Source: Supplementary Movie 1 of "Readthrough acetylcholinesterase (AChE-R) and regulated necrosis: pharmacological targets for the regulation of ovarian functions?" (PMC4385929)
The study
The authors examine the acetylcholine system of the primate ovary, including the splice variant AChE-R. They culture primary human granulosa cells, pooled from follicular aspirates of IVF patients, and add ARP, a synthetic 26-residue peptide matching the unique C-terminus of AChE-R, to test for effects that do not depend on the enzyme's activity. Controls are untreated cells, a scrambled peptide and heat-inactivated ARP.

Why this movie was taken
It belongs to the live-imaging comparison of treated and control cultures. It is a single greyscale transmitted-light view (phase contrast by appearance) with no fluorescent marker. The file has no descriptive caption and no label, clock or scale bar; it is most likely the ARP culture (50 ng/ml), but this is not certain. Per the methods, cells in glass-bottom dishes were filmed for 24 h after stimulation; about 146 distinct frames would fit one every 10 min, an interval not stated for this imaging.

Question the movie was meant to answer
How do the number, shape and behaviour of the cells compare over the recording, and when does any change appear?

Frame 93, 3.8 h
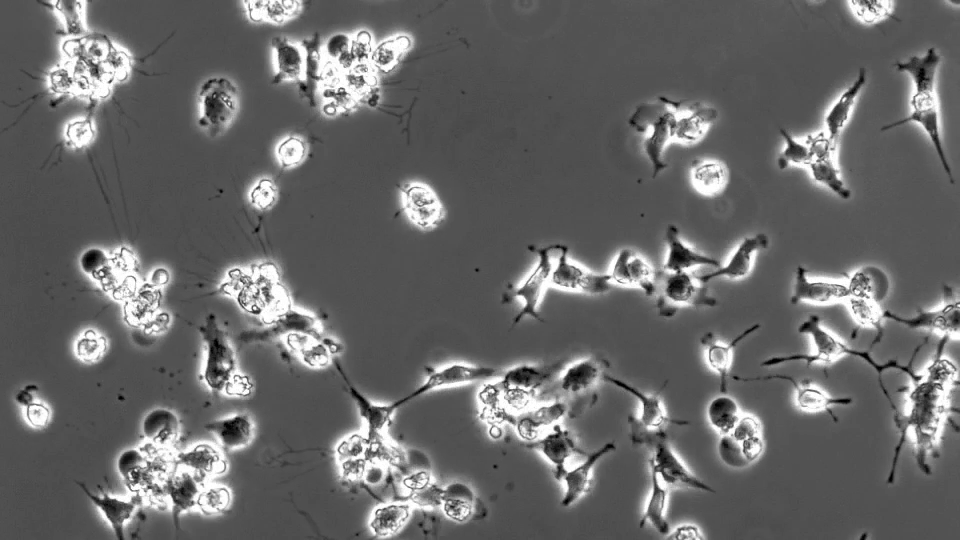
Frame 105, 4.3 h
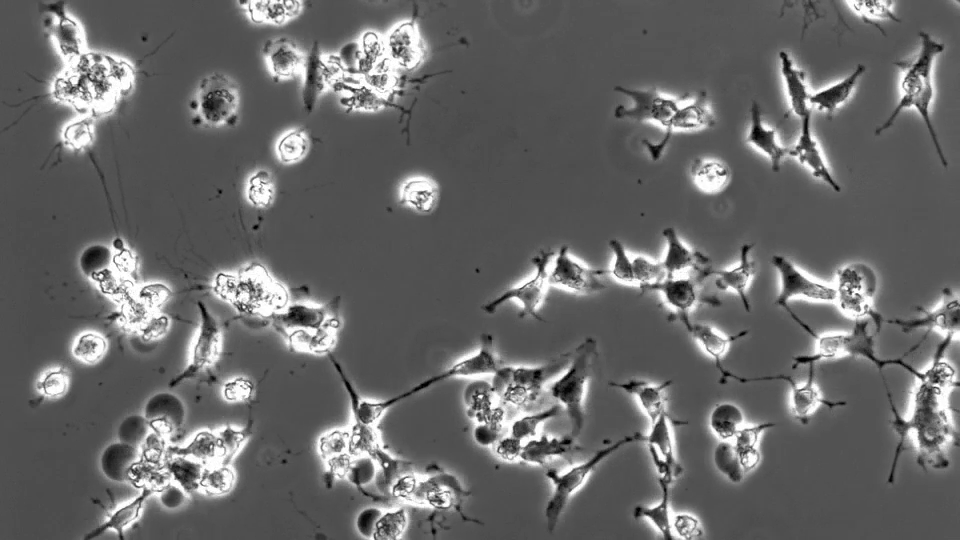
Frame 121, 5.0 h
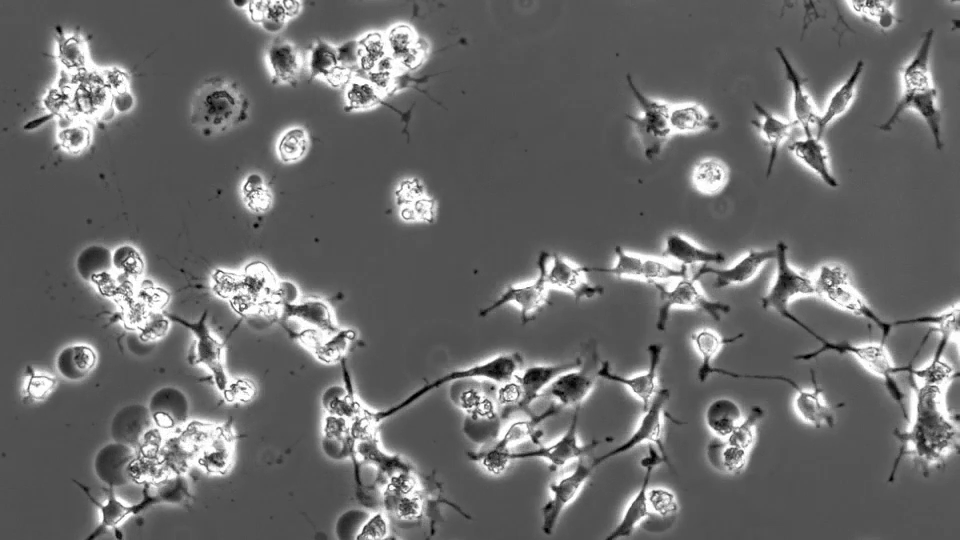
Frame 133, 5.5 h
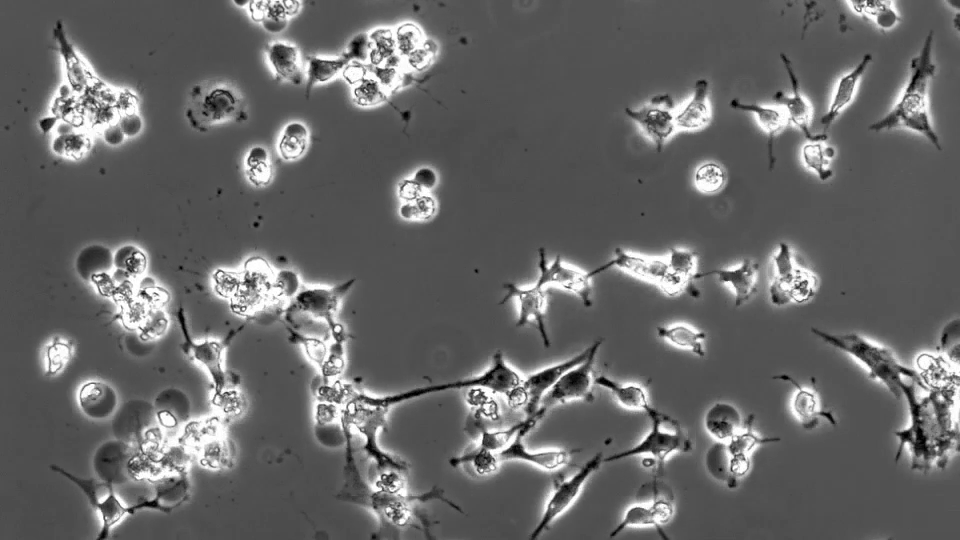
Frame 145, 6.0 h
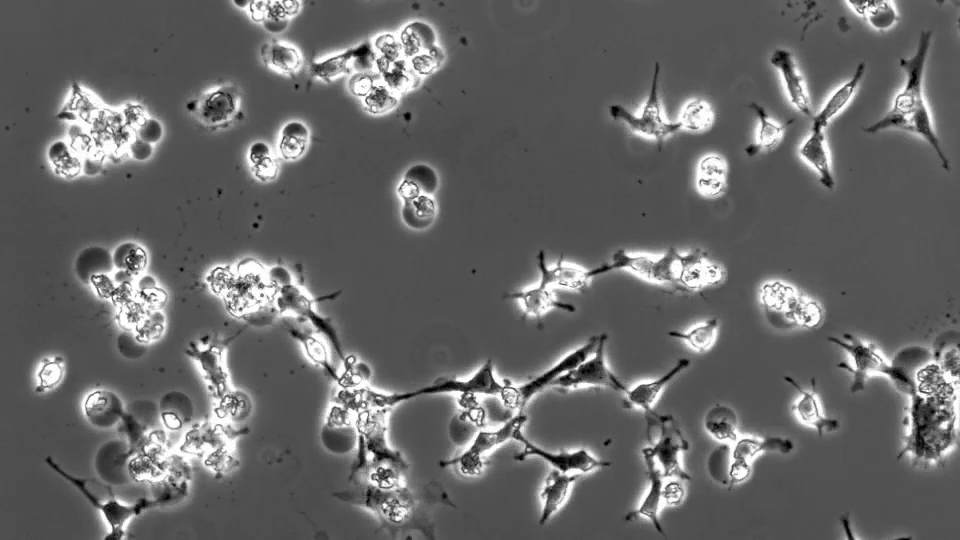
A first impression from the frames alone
Large membrane balloons fade as they grow, then last for hours without bursting. In the close-ups the lower-left blisters are phase-dark when small at 3.8-4.1 h, then larger and much paler by 5.0-5.5 h. A blister on the triangular cluster also enlarges and pales, and a shrunken form is still there at 24 h. In phase contrast a paler balloon suggests less dry mass per area, so water entry or protein leakage could dilute its contents while the envelope stays sealed enough to hold its shape. In other cell types, loss of NINJ1 leaves dead cells ballooned because final membrane rupture fails. Low NINJ1 activity in luteinizing granulosa cells is a speculative explanation.

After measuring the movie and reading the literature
Balloons on dying ovary cells often pale, then shrink
In the movie, 8 of 14 measurable balloons on dying human granulosa cells paled while swelling, and 7 of 7 followed for size lost half their visible area within hours, with no burst seen in the few watched to the end; the ballooning itself is already in the source paper, and why the balloons pale is untested.

What cannot be settled comes first. These movies carry no marker of protein, dry mass or membrane permeability, so the cause of paling is untested. What can be checked is shape and grey level.

As cells in the presumed ARP culture die, they push out smooth, round, phase-dark blisters. The first reader said these fade as they grow and then last for hours unburst. In 8 of 14 blisters with a measurable growth phase, contrast fell as area rose. Two were mixed, including the lower blister of the triangular cluster, and four did not fade. Paling is therefore common, not general. Focus and background were steady, and young dark blisters sit beside older pale ones in one frame. At near-constant size contrast clearly fell in 4 of 7, slightly in 1 and not in 2, so shade-off with size is not the only cause.

The blisters do not simply last. Seven of 7 followed for size lost half their visible area 1.3-4.3 h after peak. Area overstates this: fitted radius fell clearly in 4 of 6, little in the other two. The remnant on the triangular cluster at 24 h is small and mottled. No burst was seen in 7 blisters viewed to their end, but four others were covered or moved, three abrupt drops were not viewed, and the 10-min interval could hide one.

The simplest reading is water entry and dilution, then slow loss. Integrated contrast did not fall during growth in 10 of 10 blisters, as dilution with cytosol inflow predicts. Against pure dilution, blister B then lost about a fifth of its signal at constant size, and evidence for late leakage is mixed across six blisters.

Movie 2, probably a control, has one such blister: it pales as it grows but is still inflated at the end. Paling is thus not specific to the peptide, and shrinkage did not repeat there.

The NINJ1 idea is poorly supported: the source attributes this death to necroptosis, for which NINJ1 is reported dispensable. SIGLEC12 is a better but equally untested candidate.

The nearest paper is the source itself. It reports ballooning, rarer in controls, with LDH release, and Fig. 4c shows pale balloons inflated at 16 h. Ballooning and burst of granulosa cells are also reported elsewhere. What remains new is a per-blister time course in one movie, of modest interest. A cytosolic fluorescent protein, sized dextrans and quantitative phase imaging would be the deciding tests.

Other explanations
1. Mainly optical, i.e. halo, shade-off or threshold effects (about 15%): shade-off must contribute, and shrinking visible area is partly fading below threshold. Against as sole cause: constant-size fading in 4 of 7, dark and pale blisters in one frame, fitted radius falling in 4 of 6.
2. Protein leakage already dominates in growth (about 12%): LDH is released by 5 h in sister cultures and B loses signal at plateau; but integrated contrast did not fall in growth in 10 of 10, though occlusion limits this.
3. Failed SIGLEC12-type rupture (about 5%): SIGLEC12 loss leaves human necroptotic cells as bubbles; untested in granulosa cells.
4. Failed NINJ1 rupture, the first reader's idea (about 2%): NINJ1 is reported as not required for rupture in necroptosis and was not measured here.
5. Gas-bubble death (below 1%): known from an abstract only, favoured at 4-22 C; these cells were in a heated chamber.

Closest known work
Nearest: PMC4385929 (source, opened): same cells, same balloons, persistent pale balloons in Fig. 4c. Left as new: only the per-blister time course (paling in 8 of 14, loss of visible area in 7 of 7).
PMC6370808 (opened, passages): ballooning and cell burst in human granulosa cells with C2-ceramide; differs in reporting burst, and no blister time course in the passages read.
PMC6629826 (opened, passages): same group's review, ballooning and burst typical of necroptotic cells.
PMC12779560 (opened, passages): SIGLEC12 loss gives unruptured bubbles in human necroptosis; other cells, genetic cause.
PMC9754625 (opened, passages): NINJ1 loss or glycine keeps pyroptotic macrophages ballooned; not needed in necroptosis.
PMC5732807 (opened, passages): quantitative phase imaging of necrotic swelling, blebs and rupture, within minutes.
PMC8413278 (opened, passages): holographic imaging of necroptotic swelling, no single-blister dilution in the passages read.
PMC4480731 (search abstract only): gas-bubble death.

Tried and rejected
Whole-frame segmentation picked up background and was dropped. One tracker crashed on a missed seed and was fixed. Tracks of bar, r3 and r840 were not used because of fragments or overlap; chain1, pairLow and topR are small or overlapped but are counted as non-fading. The dot track before about 7.5 h is other material. Circle fits are indicative only. Drops in triR (frame 297) and duoR (frame 301) were viewed and were a covering cell and a mask breaking up on a faint blister. One search for NINJ1 in ovary gave nothing relevant. Corrected from the first version: 'five other blisters' included one already counted, and non-fading tracks had been left out.

